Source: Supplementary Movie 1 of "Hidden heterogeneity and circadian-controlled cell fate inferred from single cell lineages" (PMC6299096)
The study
The authors film human colon cancer cells (HCT116 p53-VKI, a clonal line with one endogenous TP53 allele tagged with Venus) before and during treatment with the chemotherapy drug cisplatin, follow lineages by hand, and compare the timing of division and death, and p53 levels, among related cells.

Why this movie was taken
It is an example of the lineage-tracking time-lapse experiment. Three panels show the same field: phase contrast (left), H2B-ECFP, a nuclear chromatin marker used for tracking (middle), and p53-Venus, which reports p53 protein (right). Medium was replaced with medium containing 12.5 µM cisplatin 50 h into the experiment. Three lineages are marked with purple, teal and yellow tracks; tracking used H2B-ECFP, with phase as a check where that channel was ambiguous. Images were taken every 30 min; the printed clock (bottom left) runs from 0 to about 121 h. Scale bar 25 µm.

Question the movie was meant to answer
What do individual cells and their descendants do before and after the drug is added, and does the p53-Venus signal change?

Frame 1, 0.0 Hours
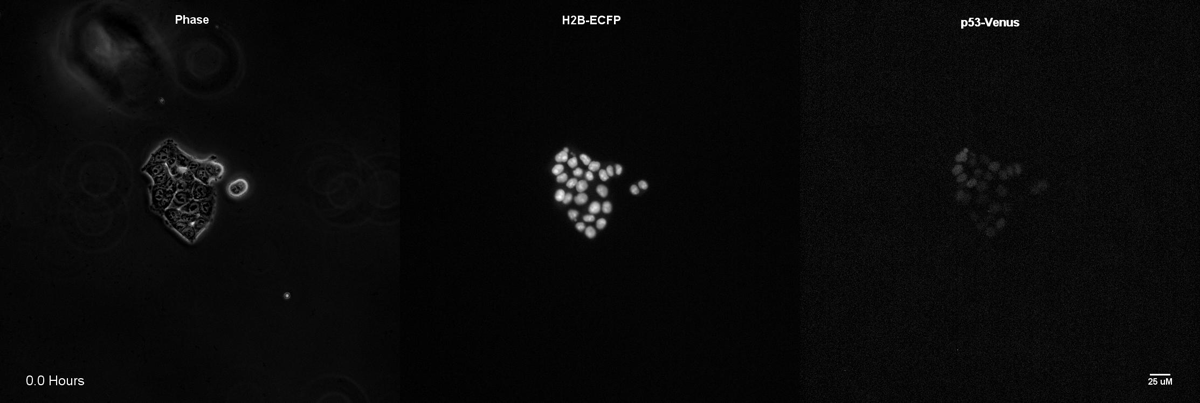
These HCT116 colon cancer cells are growing as an epithelial colony before any drug, and they keep p53 low. In unstressed cells p53 is made continuously, but MDM2 ubiquitinates it and the proteasome destroys it within minutes. Cisplatin crosslinks DNA, which stalls replication. From other work, the resulting ATR/ATM checkpoint signalling stabilises p53, which can then arrest the cycle through p21 or promote apoptosis. The experiment asks how each cell and its descendants divide, arrest or die once the drug arrives at 50 h, and whether relatives behave alike.

About two dozen cells sit in one tightly joined island with a sharp free margin, and two more nuclei lie just outside it. H2B-ECFP shows mostly smooth, oval interphase nuclei without obvious condensed metaphase plates. The outlying nuclei lie side by side within a compact, phase-bright body, so they are probably recently divided sisters that have not yet spread; the narrow, parallel pair at the nearby colony corner may be another. A few small H2B-positive bodies beside nuclei could be micronuclei or debris from a dying cell.

p53-Venus is barely above background, slightly stronger in some nuclei at one edge. That fits basal p53 with modest cell-to-cell variation, and gives the baseline for judging the drug response.

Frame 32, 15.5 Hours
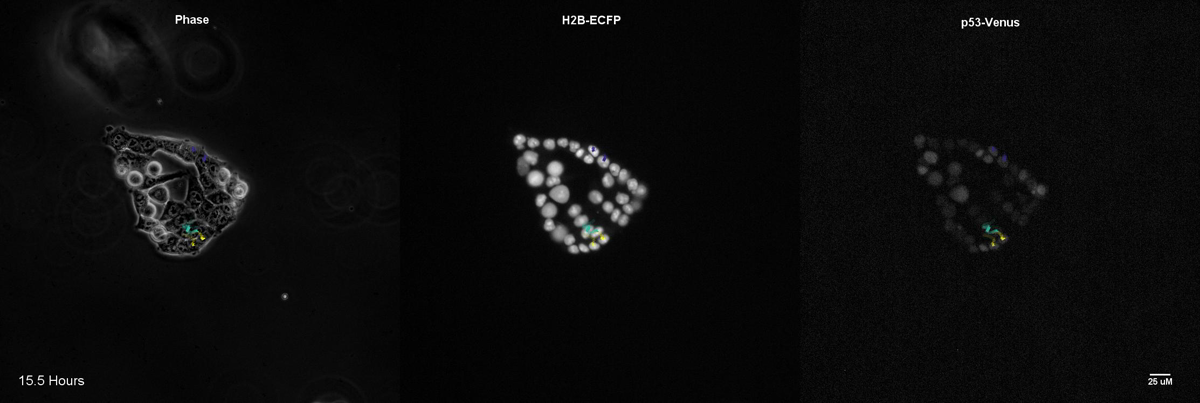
The colony is proliferating without drug, and its cells cycle out of step. Nuclei increase from about two dozen to roughly forty. The teal founder divides at about 5 h, the purple at about 5-5.5 h and the yellow at about 9 h. Each pair stays close, as expected for epithelial sisters held by cell junctions, and all six daughters remain in interphase, consistent with a cycle longer than the 6.5-10.5 h since their births.

One of the outlying pair turns ragged by 2-3 h, probably dying, and both join the colony by about 4 h. A small gap opens beside the dividing teal cell at 3.5-4 h, as neighbours round up, and closes by about 7 h as their daughters spread. The island has spread, with many nuclei now lining its margin. At 15.5 h several neighbours are again round and phase-bright, with broad H2B discs, so they are probably entering mitosis together, while the interior starts to thin.

p53-Venus stays near baseline, so ordinary cycling has not visibly triggered a sustained, colony-wide p53 rise.

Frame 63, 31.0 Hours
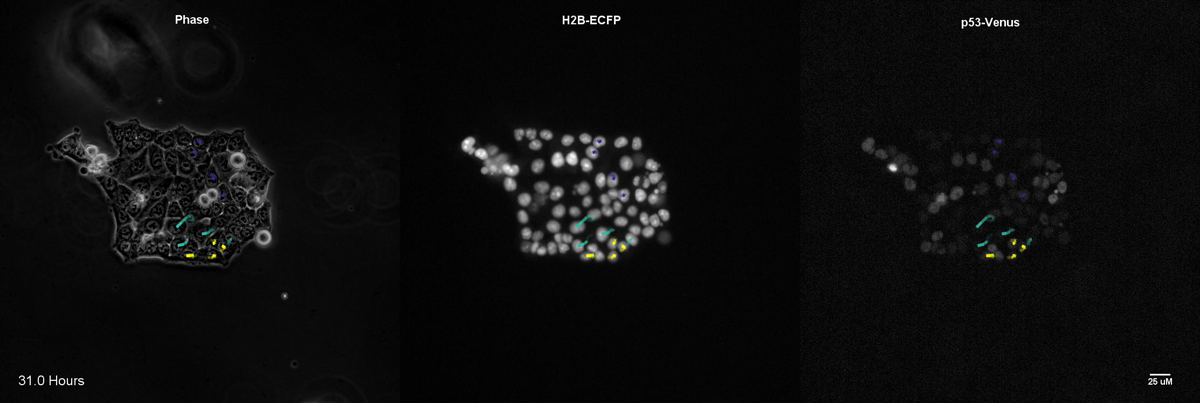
All three tracked lineages complete a second round of division before any drug. The two teal daughters divide at about 19-20 h, the purple at 20.5-21.5 h and the yellow at 22.5-24.5 h, roughly 13.5-16 h after their own births. All twelve granddaughters persist at 31 h. Relatives are therefore keeping similar cycle times, probably through inherited growth and cell-cycle regulators. The colony has nearly doubled to about 80 nuclei, and groups of small nuclei replace the broad discs by 17 h, supporting mitotic rounding for at least some of those cells.

As those cells round, the thin interior opens into a wide gap by 16.5-17 h. It breaks through to the free margin at about 21.5 h and is filled by about 27 h as cells spread and divide, with purple granddaughters passing from its edge into a continuous sheet. This was probably a tension-driven tear resealed by crawling.

At one corner, clumped, phase-bright cells are drawn out as a strand. A compact p53-Venus-bright body there since 23 h could be a dying or spontaneously stressed cell, though shrinkage or autofluorescence could brighten it. Elsewhere p53 stays low.

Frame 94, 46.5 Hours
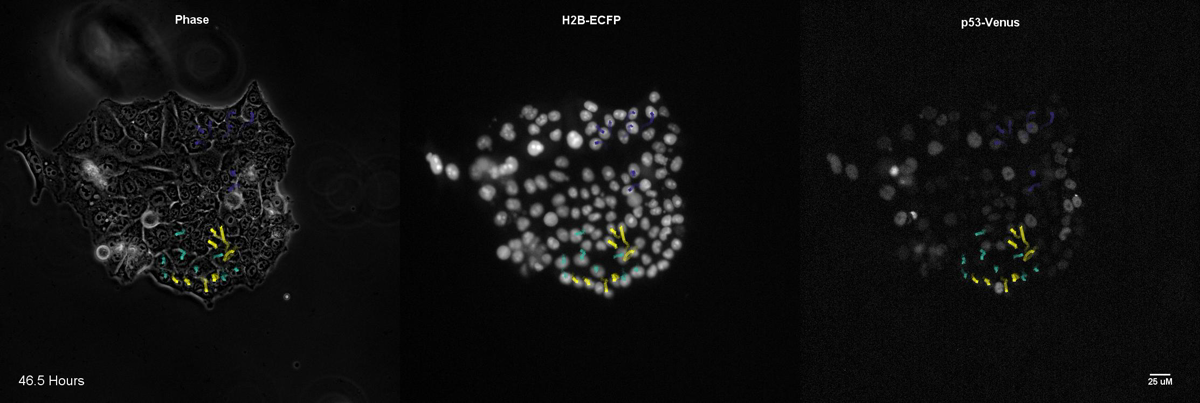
The colony completes a third round of division while still drug-free, and its lineages stay in step with their own histories. Teal cells reach about eight by 36 h, purple by about 39 h and yellow by about 41 h, its four divisions falling between 39.5 and 41 h. That repeats the order of the first two rounds at intervals of about 14-17 h, so cycle length is being passed on with modest drift. No tracked cell is evidently lost, and the colony now has over 100 nuclei.

As cells rounded along the margin, another interior gap opened by 34-36 h and closed over the next few hours. That supports tension from rounding and crawling neighbours, with spreading cells resealing the sheet. At the strand's tip, two cells stretch away from the island.

Two neighbouring H2B-bright nuclei enlarge without obviously dividing, and at least one has modestly raised p53-Venus, perhaps from spontaneous damage or delayed cycling. Compact p53-Venus-bright bodies remain few, and most nuclei stay near baseline 3.5 h before cisplatin.

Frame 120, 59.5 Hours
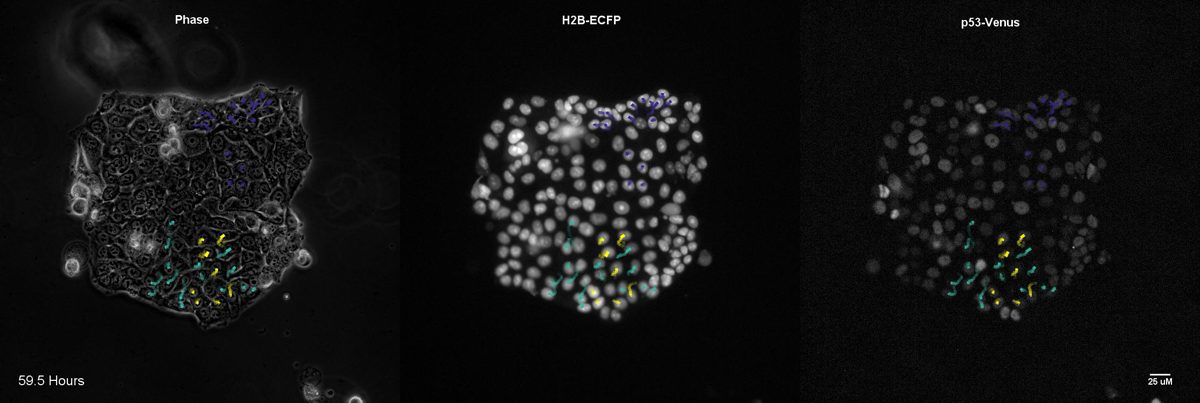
Cisplatin arrives at 50 h, yet cells already close to mitosis still divide. Teal cells go from about eight to about fifteen or sixteen between roughly 49.5 and 53.5 h, and purple cells from eight to sixteen between about 50.5 and 55 h, both near their inherited schedule. They had probably finished most replication before crosslinks accumulated. Yellow cells, about 9-10.5 h old at drug addition, remain at about eight by 59.5 h, when all are overdue by the earlier rhythm. They may have met the drug in S phase and been slowed by checkpoint signalling, though a delay of a few hours cannot prove arrest.

p53-Venus now rises modestly in most nuclei, including the formerly dim interior: the typical nuclear signal climbs from about 55 h to roughly twice its pre-drug level. Such a broad, gradual increase fits p53 stabilisation by DNA damage.

Interior gaps widen around 51-53 h amid rounding cells, then reseal by 57.5 h, so motility persists. The strand-tip cells become a detached, rounded body by 51 h and later leave view; medium exchange could explain this as well as death. No tracked cell is clearly lost.

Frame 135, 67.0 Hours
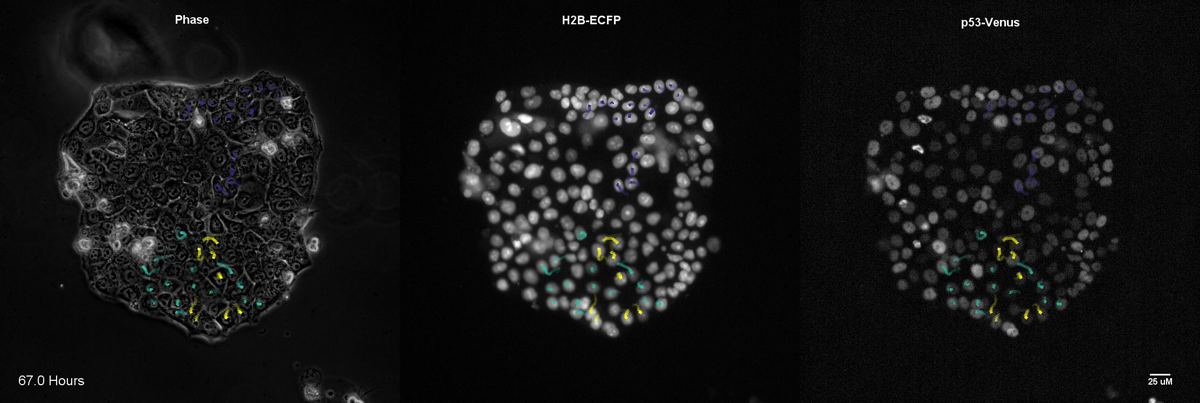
The yellow lineage is now clearly held up rather than merely late. About eight cells remain 26-27.5 h after their births, well past their earlier 14-17 h cycle, and none visibly divides. They were about two-thirds through their cycle at drug addition, so they probably met crosslinks during replication, with checkpoint signalling and p53-driven p21 holding them in S or G2. Teal and purple stay near fifteen or sixteen each, but teal is only now coming due and purple mostly not yet, so their pause is still uninformative. A few untracked interior cells round up, so some mitotic entry probably continues.

p53-Venus rises further, to roughly three times its pre-drug level, and nuclei near the margin are now about 1.8 times as bright as those deep in the interior, so stabilisation is sustained but uneven.

Between 66 and 67 h, one of the enlarged H2B-bright nuclei shrinks into a compact body bright for p53-Venus, and another appears nearby. This looks like early apoptosis, though compaction itself concentrates the signal. Tracked cells survive and keep migrating within the spreading sheet.

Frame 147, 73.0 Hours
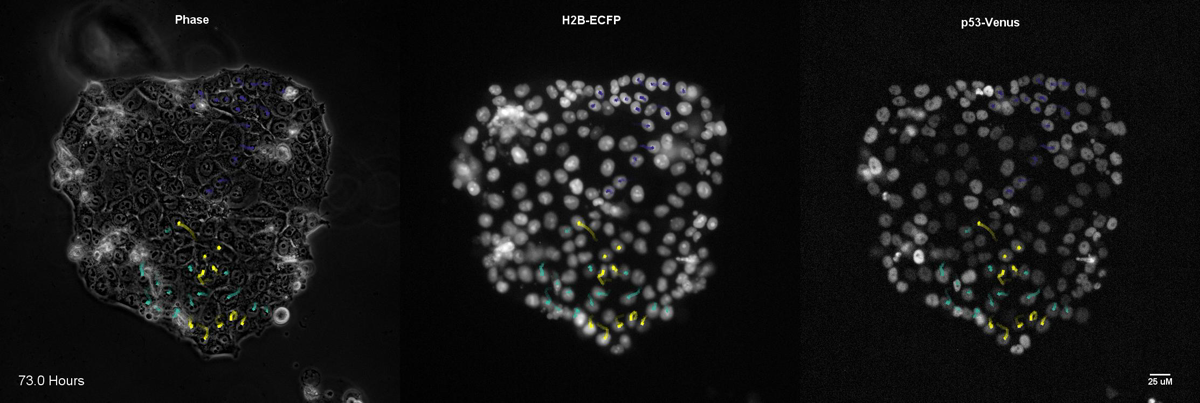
Division and death now both reach the tracked lineages. Two yellow cells, one in the central group and one at the margin, round up and split at about 68.5 h, taking the lineage from eight to ten. They divide about 28 h after birth, so for these cells the block was a long delay. They probably repaired or bypassed enough crosslinks to satisfy the G2 checkpoint, or entered mitosis with damage.

Teal begins to lose cells. A teal nucleus at the margin condenses at 68.5 h, brightens for p53-Venus and breaks up within an hour or two. A second teal cell along the same margin follows at 70.5 h, a third shrinks at 72.5 h, and a neighbour of the first probably dies under the debris. Chromatin condensing and then fragmenting over one to two hours is typical of apoptosis. Purple remains near sixteen, now overdue.

Untracked cells die too. The remaining enlarged nucleus becomes ragged and breaks into a broad mass of H2B-positive fragments around 71-72 h, while the compact p53-Venus-bright body beside it blurs, probably as membranes fail. Among survivors p53-Venus is about four times baseline and uneven, lower in the interior.

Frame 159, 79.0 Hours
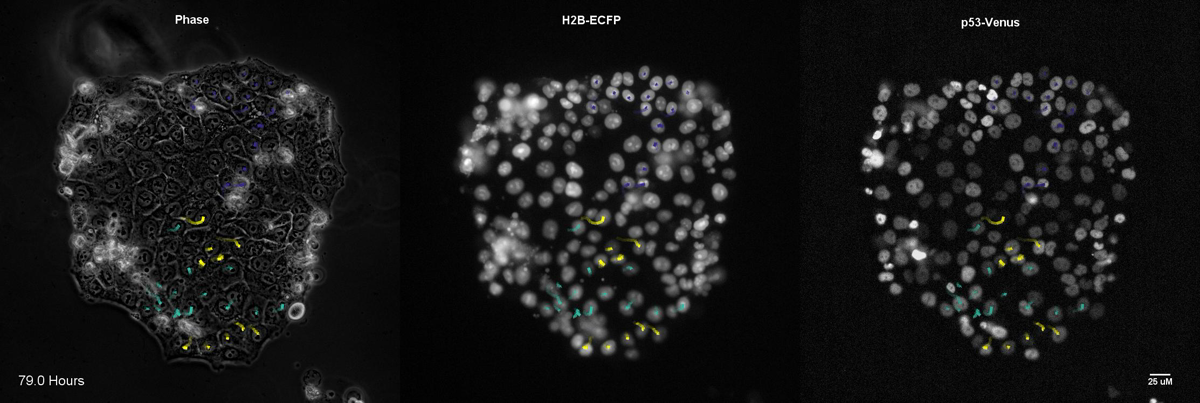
The tracked lineages share a prolonged delay after cisplatin while teal and then purple lose cells. The teal nucleus that shrank at 72.5 h breaks into small H2B granules by about 74 h, and its track stays behind on the debris as relatives crawl past. At least three teal cells, probably four, have therefore died, and about eleven remain. A purple cell deep in the colony condenses its chromatin and turns brighter for p53-Venus at 78.5-79 h, the first purple loss. Yellow stays at ten.

No tracked cell divides. Surviving teal cells are about 25-30 h old and purple about 24-28.5 h, so both have overrun their earlier rhythm. They probably began or finished S phase with crosslinked DNA, leaving checkpoint signalling and p21 to hold them, though the two late yellow divisions warn against calling this permanent.

Among untracked cells, one at the free margin condenses by 75 h while becoming intensely p53-Venus-bright, and its nucleus is granular by about 77 h, a sequence typical of apoptosis. Surviving nuclei keep p53 near five times baseline, still lower in the interior, and yellow cells continue to crawl: damage blocks cycling without stopping motility.

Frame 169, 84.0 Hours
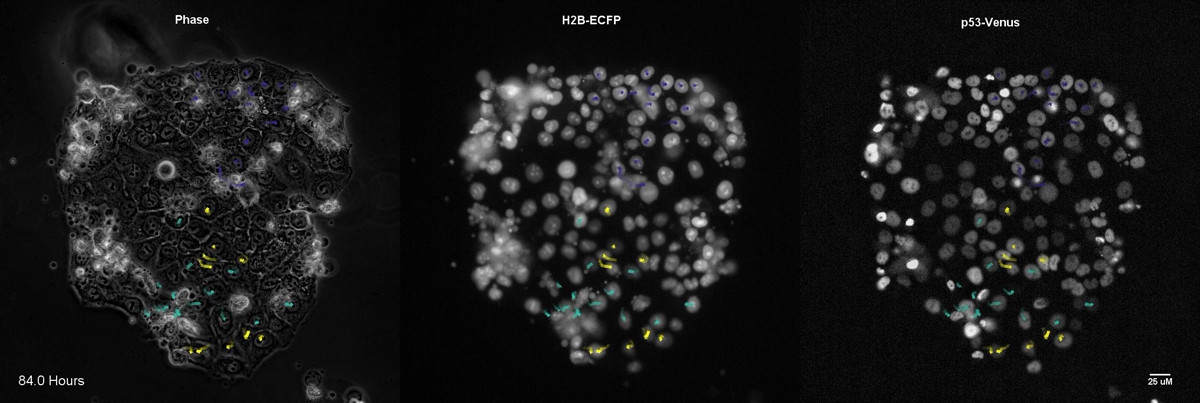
Cisplatin killing spreads through all three tracked lineages, while survivors remain stalled. Two more purple nuclei condense, one into a tiny H2B-bright ball at 80.5 h and the other at about 82 h, after its p53-Venus had risen for two hours or more; blurred chromatin follows in each place, with no daughters, so these are deaths rather than divisions. A teal nucleus condenses at 80.5 h and is fragmented by 81.5 h, and another collapses at 82.5 h. A yellow cell at the margin, one that had never divided in drug, compacts between 81.5 and 83.5 h, the first yellow loss.

Untracked interior cells die as well. One rounds by 80.5-82 h and turns granular by 82.5-83 h, perhaps dying in attempted mitosis, although apoptotic rounding could look the same. Another nucleus fragments beside the upper teal cell by 81.5 h.

Two large interior cells round up at about 84 h, one near the purple cells, so mitotic entry may still leak through. p53-Venus stays raised but dimmer in the interior, where death nevertheless occurs: p53 level at one moment does not by itself predict fate.

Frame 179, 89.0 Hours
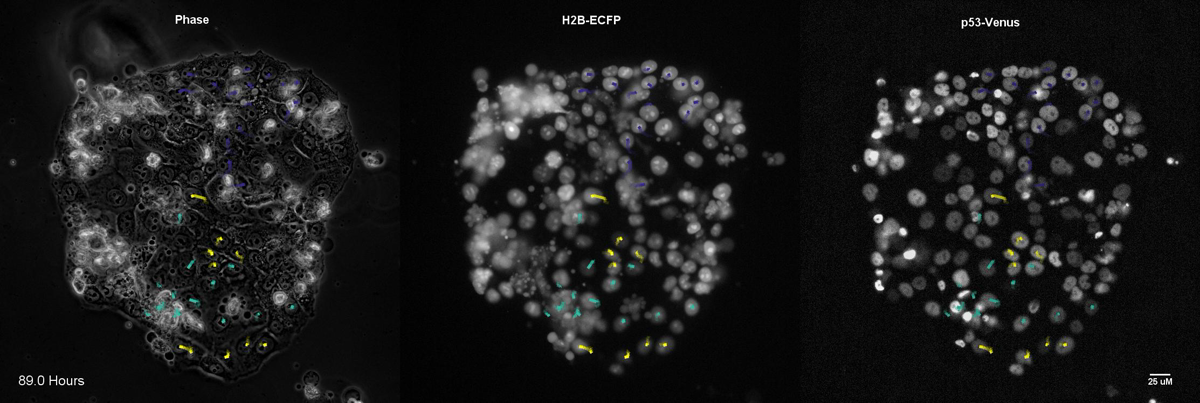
Cisplatin damage is now killing cells faster than the colony makes new ones, and mitosis itself looks hazardous. The rounded cell near the purple lineage leaves mitosis at about 85 h with uneven chromatin masses, one of them two-lobed. The lobed mass stretches, and by 88.5 h it is a narrow, shrunken streak with compact p53-Venus spots, so this damaged division probably ends in death within about four hours. The other rounded interior cell contracts by 85.5 h and becomes a lobed chromatin rosette by about 86 h without dividing. Its p53-Venus never becomes intense, unlike many dying cells at the margin.

Teal loses two more cells. The upper teal nucleus, intact at 84 h, condenses into an intensely H2B-bright crescent at 85 h and then breaks into granules, as when caspase-activated nucleases cut chromatin. A lower one among the debris shrinks and turns p53-Venus-bright by about 88 h. About seven teal cells, thirteen purple and nine yellow remain intact. Along the debris-laden flank, another nucleus scatters into small granules by 88-89 h.

Yellow cells keep crawling. Survivors retain raised p53, consistent with unresolved damage 39 h into treatment.

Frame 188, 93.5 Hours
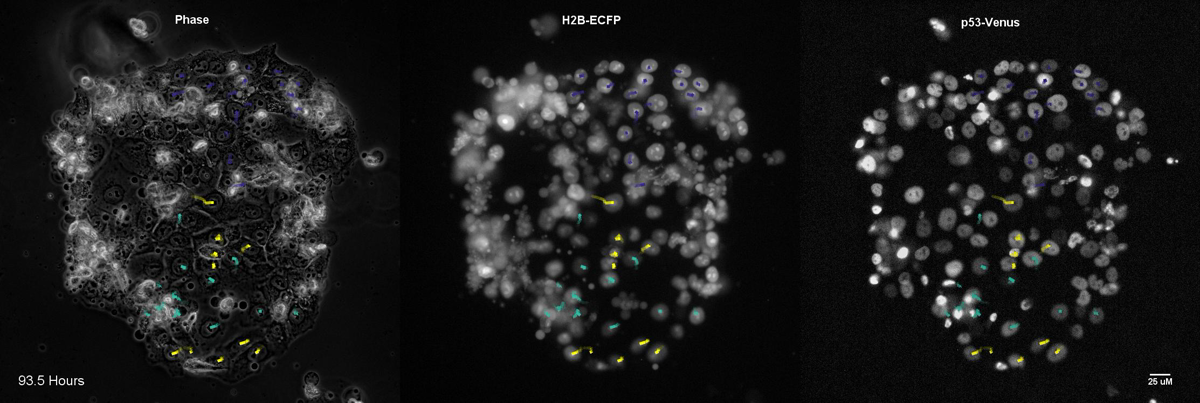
Cisplatin killing continues, and one of the late-dividing yellow cells now loses a daughter. In the central yellow group, one of the pair born at 68.5 h condenses at 92.5-93.5 h: its outline roughens and its nucleus becomes a compact, p53-Venus-bright body, typical of early apoptosis about 25 h after that delayed division. Its sister keeps an intact nucleus. The other yellow cells do not divide, and some still crawl: the uppermost moves several micrometres past neighbouring debris. Motility therefore survives the cycle block, as before.

Among untracked cells, the elongated, condensed remnant of the abnormal division roughens by about 92 h and spreads into granular chromatin, and a neighbour of the marginal yellow cells shrinks and turns p53-Venus-bright at about 93 h. A rounded, speckled interior cell blurs into lobes without dividing. The older chromatin rosette keeps its lobes for hours, but the granules on the flank disperse, probably as dead cells break up and drift off.

A detached, p53-Venus-bright body appears outside the colony at about 93 h, and its origin is unseen. Dark spaces widen in the interior, perhaps because too few cells remain to reseal them quickly. Surviving nuclei keep p53 raised.

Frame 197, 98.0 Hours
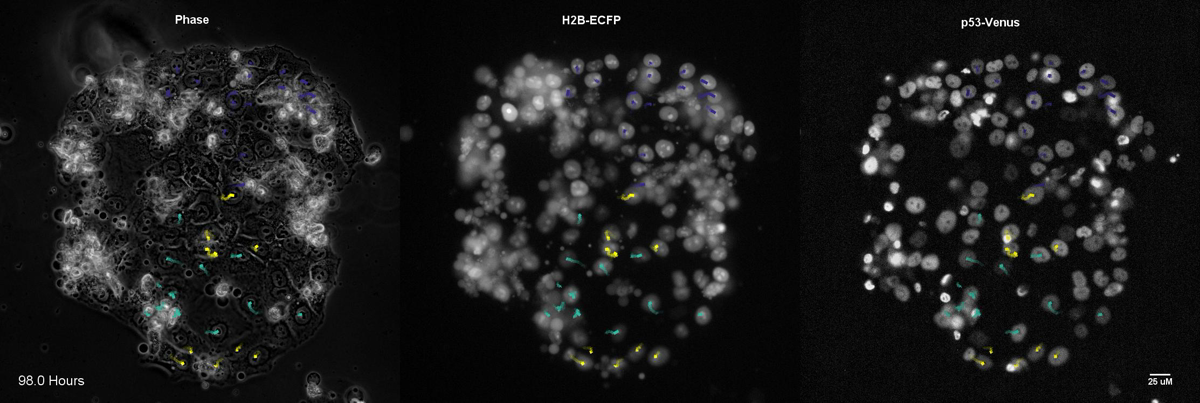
Cisplatin continues to kill cells one at a time, 48 h after it was added, while the survivors stay blocked yet mobile. A marginal yellow cell, daughter of the other late division, loses its clear nucleus at about 95 h: its chromatin turns granular, its p53-Venus clumps, and its track stops. Yellow is down to seven. So far one daughter from each late yellow division has died, which suggests that dividing in the drug did not rescue these cells.

Between the purple cells, an untracked nucleus condenses and turns H2B-bright by 95 h. It stretches out at 96-97 h and becomes a granular streak by 98 h, a roughly 3 h course typical of apoptosis. The purple track closest to it belongs to a cell already dead, so purple stays at thirteen. A second, already compact nucleus beside the debris-laden flank breaks into lobes by about 96 h.

The bright body outside the colony sweeps past within about an hour around 95-96 h and leaves view, far too fast for crawling, so it was a detached, floating cell.

No tracked cell divides, and several teal and yellow cells keep crawling. Intact nuclei retain raised p53, so the damage response persists.

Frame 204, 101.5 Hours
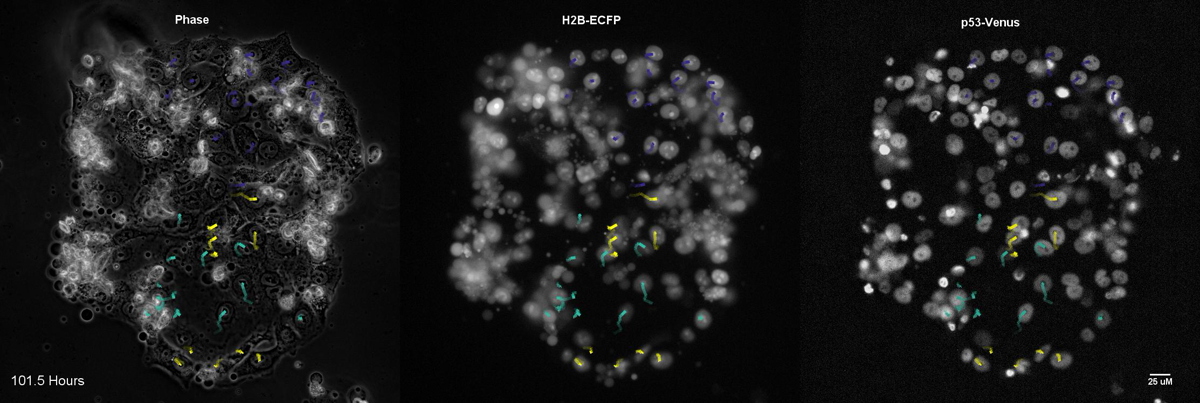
Cisplatin damage keeps removing cells one at a time, while the intact tracked cells neither divide nor stop moving. Among the upper purple cells, a tracked nucleus, smooth at 99 h, shrinks and turns bright for H2B and p53-Venus at 99.5-100.5 h, then blurs while its track stays behind. This fourth purple death leaves twelve purple cells. It comes about 17 h after the previous one, so relatives born within a few hours of each other do not all die together.

In the interior, a dim nucleus above the central yellow group gives way to a cluster of small H2B granules by about 98.5 h, which stays loosely together for hours: probably apoptotic bodies held beside living neighbours. A nearby chromatin mass slowly becomes speckled.

The uppermost yellow cell travels roughly 20 µm in 3.5 h, and several lower teal cells also crawl, so the migration machinery still works under sustained damage. One H2B-bright nucleus near the margin stays smooth and whole throughout, showing that bright chromatin alone does not mark death. Surviving nuclei keep p53 raised without a new colony-wide change.

